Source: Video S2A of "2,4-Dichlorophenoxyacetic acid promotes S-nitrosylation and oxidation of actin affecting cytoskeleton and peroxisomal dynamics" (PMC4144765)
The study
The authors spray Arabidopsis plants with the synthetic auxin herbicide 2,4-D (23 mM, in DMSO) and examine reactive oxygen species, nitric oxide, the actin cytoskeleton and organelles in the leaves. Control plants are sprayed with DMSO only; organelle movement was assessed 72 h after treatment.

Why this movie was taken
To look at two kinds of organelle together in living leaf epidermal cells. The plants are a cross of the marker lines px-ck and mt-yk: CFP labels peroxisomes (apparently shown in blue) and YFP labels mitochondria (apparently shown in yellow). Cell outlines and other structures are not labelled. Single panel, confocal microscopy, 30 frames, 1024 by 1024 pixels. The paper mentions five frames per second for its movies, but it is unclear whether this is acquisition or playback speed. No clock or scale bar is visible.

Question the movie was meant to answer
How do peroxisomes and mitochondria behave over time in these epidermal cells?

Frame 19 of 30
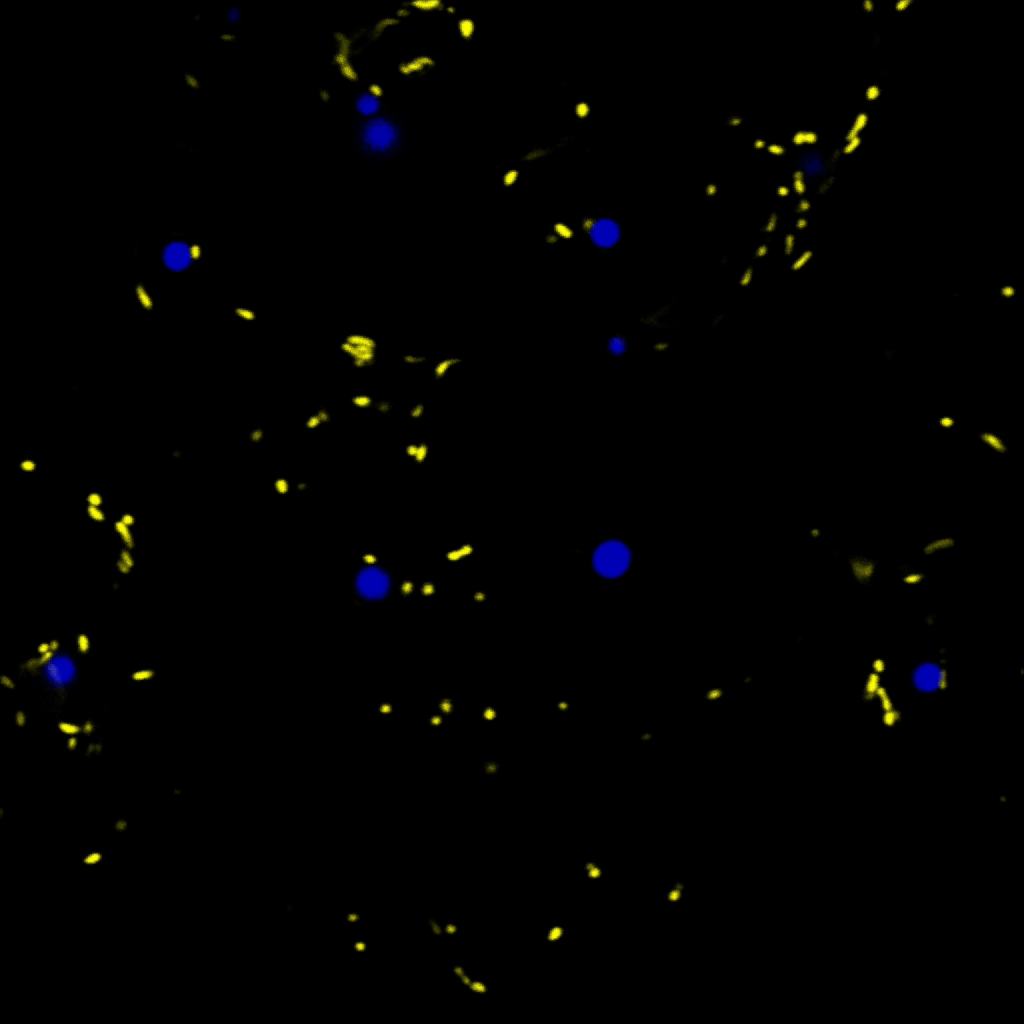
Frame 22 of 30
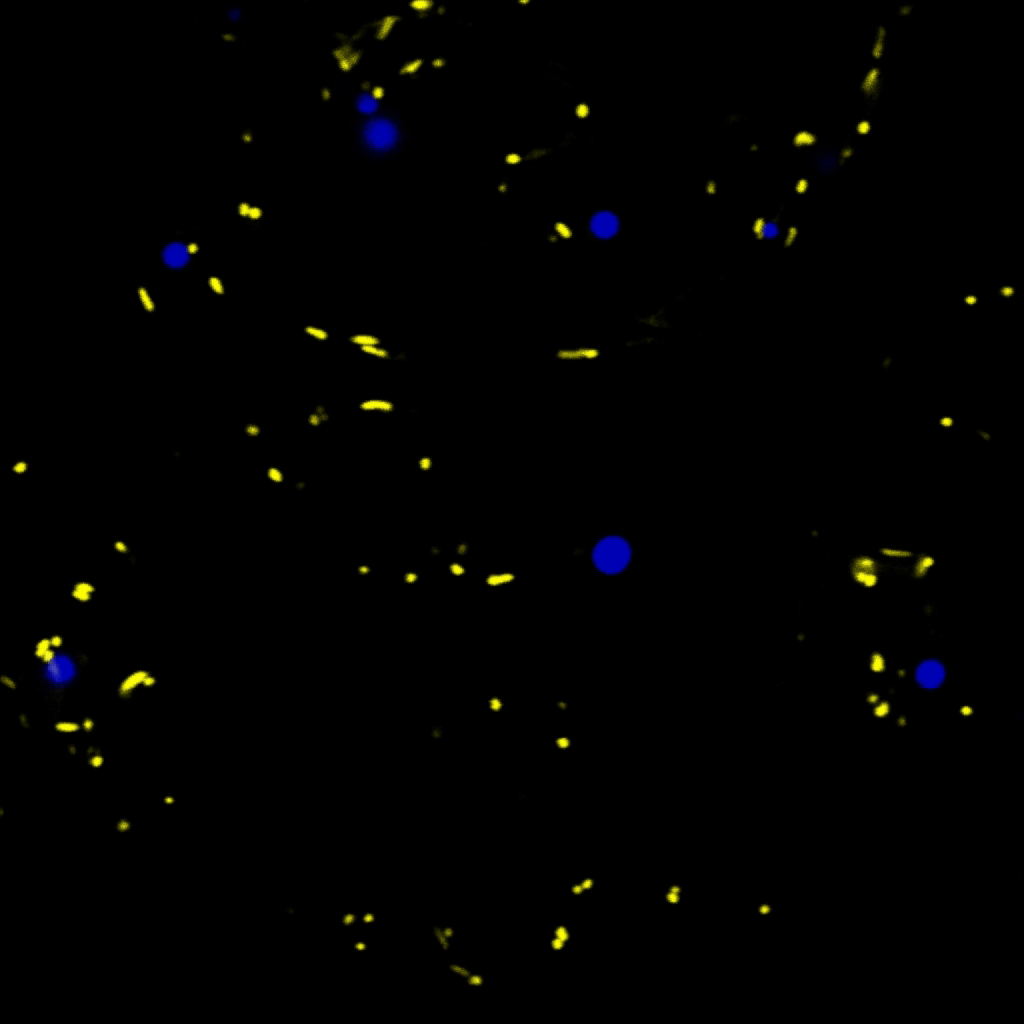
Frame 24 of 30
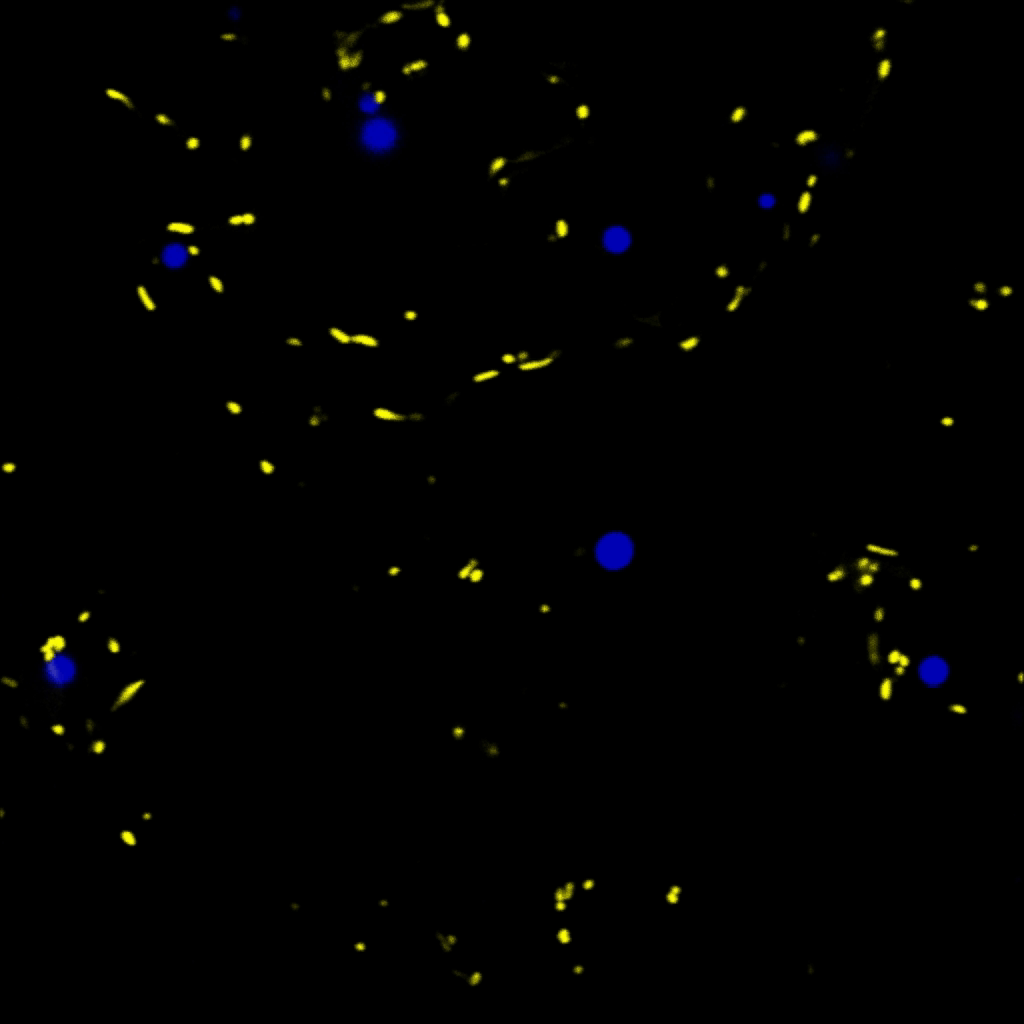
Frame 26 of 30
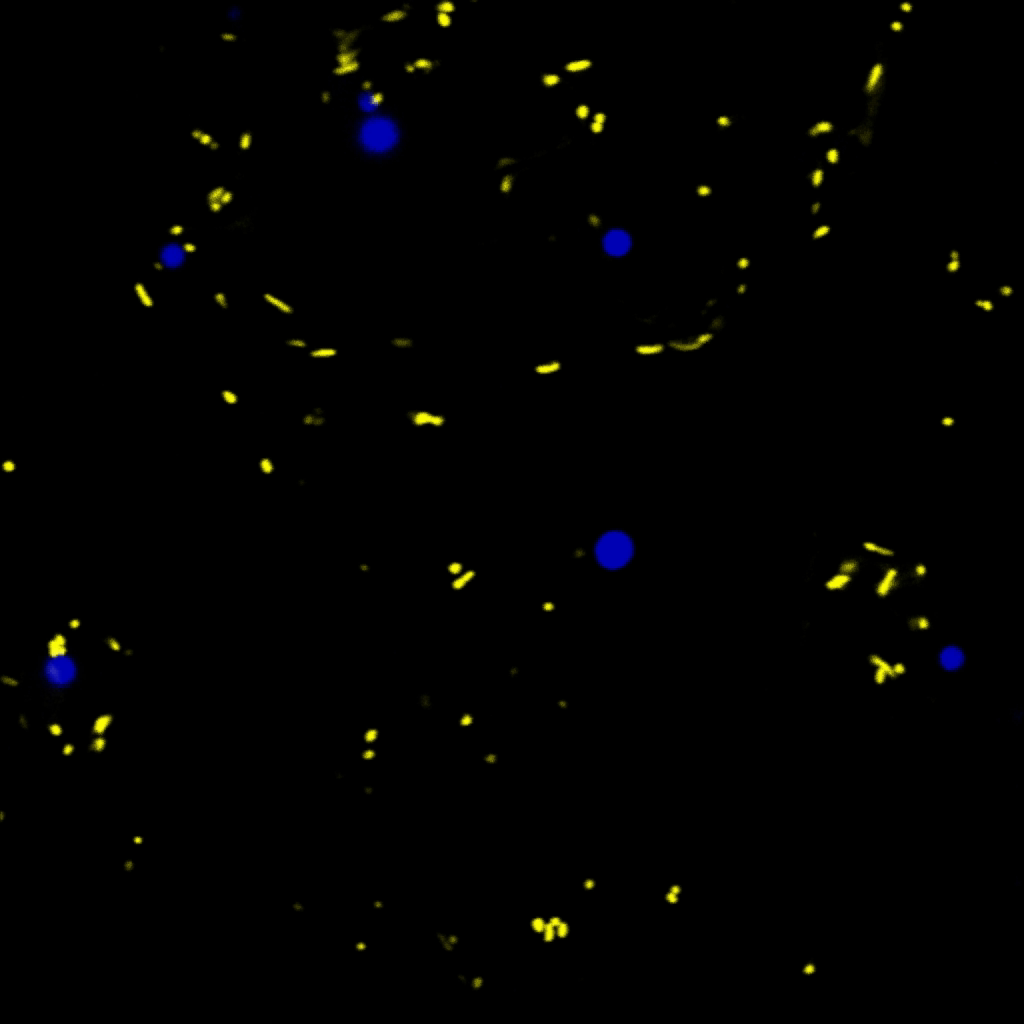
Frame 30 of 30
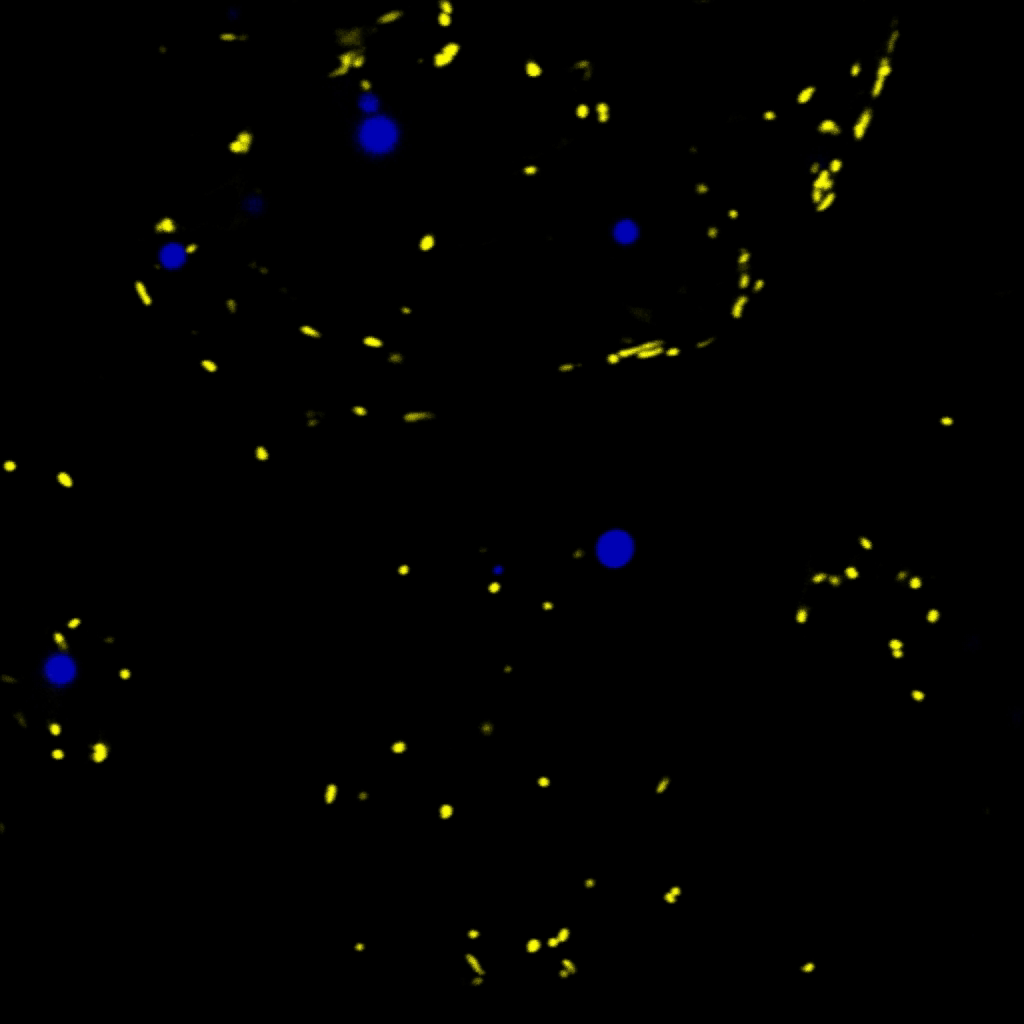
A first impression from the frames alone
Mitochondria arrange in open rings that hint at unlabelled round bodies, and one ring outlasts its peroxisome. Near the lower-right peroxisome, mitochondria gather from about frame 19. In frames 27-30, after that peroxisome has moved off and faded, they remain as an open loop around an empty centre several mitochondrial lengths wide. Mitochondria also come to encircle the lower-left peroxisome at a short distance (frames 21-30), after an edge row strings out toward it around frame 17. A curved band of mitochondria also lies above the upper-left pair from about frame 16. Mitochondria and peroxisomes are known to associate with chloroplasts and to collect around nuclei. My inference is that an unlabelled chloroplast or nucleus organises these groups and that the peroxisome is only another neighbour of it. The earlier notes treated them as ordinary clusters.

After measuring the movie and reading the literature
Two mitochondrial loops; nothing shown inside them
In one living leaf movie, mitochondria make a lasting loop at one of three places and a late open arch at a second, but whether an unseen body such as a chloroplast or nucleus sits inside cannot be tested because no such body was imaged.

What is missing comes first. The claim that an unlabelled chloroplast or nucleus organises the mitochondria needs an image of that body, or depth. Neither exists, and the display is clipped to black. The cause is untested.

What is seen, at 3 sites in 1 movie: a lasting loop, an open arch and an arc.

Lower left. About 7-12 mitochondria are near the peroxisome from the first frame, so they rearrange rather than arrive. Allowing a 90-degree gap, they form a loop in 25 of 30 frames and in all 12 late frames. They are nearly still, while mitochondria elsewhere move two to three times as far per frame. The peroxisome sits off-centre inside the clear space. The loop lasts longer than most position shuffles allow: 4 of 147 equal it at each of two gap limits. With a stricter 75-degree limit 42 of 147 do, and a looser limit saturates. So something probably holds this loop, though the evidence depends on the threshold. A cell-lobe outline would serve as well as an organelle, and a solid body filling the hole would have to lie above or below the peroxisome.

Lower right. Mitochondria within 90 px rise from 2-6 to 8-13. The peroxisome drifts away and fades, and an arch stays: one event. The arch is loop-like at 105 degrees in all of frames 26-30 but fails the strict test then. Late mitochondria favour paths used before frame 19, 25 of 42 within 5 px against 30% of the area, although 9 of 42 lie well off them. Mitochondria also crossed the interior. They slow late in the movie to the same pace as the rest, which fits either pausing on a path or holding to a body.

Upper left is only an arc, with a hazy patch that was there from the start.

The other two-colour movie has loop-like groups, but shuffles match or exceed them; it gives no independent repeat. The GFP-only movies cannot test this.

The source paper uses these movies only for motility. The nearest paper opened shows mitochondria and peroxisomes grouping round visible epidermal chloroplasts, usually briefly, and warns against over-reading clusters. Mitochondria round nuclei are described in root epidermis.

Conclusion: the loop and arch are real; the hidden body is plausible at lower left, less so at lower right, and would be known biology. A chlorophyll or nuclear channel with a z-stack would decide.

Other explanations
1. An unlabelled chloroplast, nucleus or other body. About 40% at lower left, 25% at lower right. For: lower-left loop persists in 12 of 12 late frames, with near-still mitochondria and an off-centre peroxisome and beats most shuffles at two of the four gap limits; lower-right mitochondria slow late. Such grouping is known. Against: the peroxisome lies inside the lower-left hole in projection, and the largest circle free of both organelles is 25-39 px in radius with a shifting centre; the lower-right centre is crossed. Chloroplast or nucleus cannot be told apart, as there is no scale bar.
2. The peroxisome itself organises the loop. About 10% at lower left, 5% at lower right. Lower right: the arch stays as the peroxisome leaves (1 event). Lower left: some mitochondria touch it, but it is off-centre and never leaves, so this is not excluded.
3. Mitochondria at unrelated depths projecting as a loop. About 5-10%; faint out-of-focus ones are present, and there is no z data.

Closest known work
PMC8990311 (opened), nearest: same three organelles in Arabidopsis with chloroplasts visible. Mitochondria and peroxisomes cluster transiently (<10 s) round small epidermal chloroplasts, occasionally stay 10-14 s, and cluster more after high light; it warns that the eye favours clusters. Same: loose groups in epidermis. Differs: the central body is seen there, not here. PMC2424051 (opened): mitochondria surround and move with nuclei in root epidermis. PMC7935954 (opened): mitochondria wiggle slowly while associated with mesophyll chloroplasts. PMC13012880 (opened): motility of mitochondria and peroxisomes in pavement and mesophyll cells; no ring in the passages read. Barton et al. 2018 (J Cell Sci 131:jcs202275) on pavement-cell chloroplasts: cited by these papers, not found, not opened. Left as new: nothing established; only one unexplained loop and one arch in one movie.

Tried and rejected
My first draft said the loops were no more ring-like or lasting than chance and that lower-right mitochondria were not slowed. Both were too strong: a sweep of the gap limit, a larger set of shuffles and late-only steps changed them. Repeat in the other two-colour movie was withdrawn after its own shuffle test. Log-scaled mean images for a shadow of a hidden body: none, but background is clipped, so uninformative. Colour offsets that might mark chlorophyll: none above threshold. Loose empty-circle search: too permissive. Independent jitter as persistence null: too weak, replaced by a coherent shuffle.

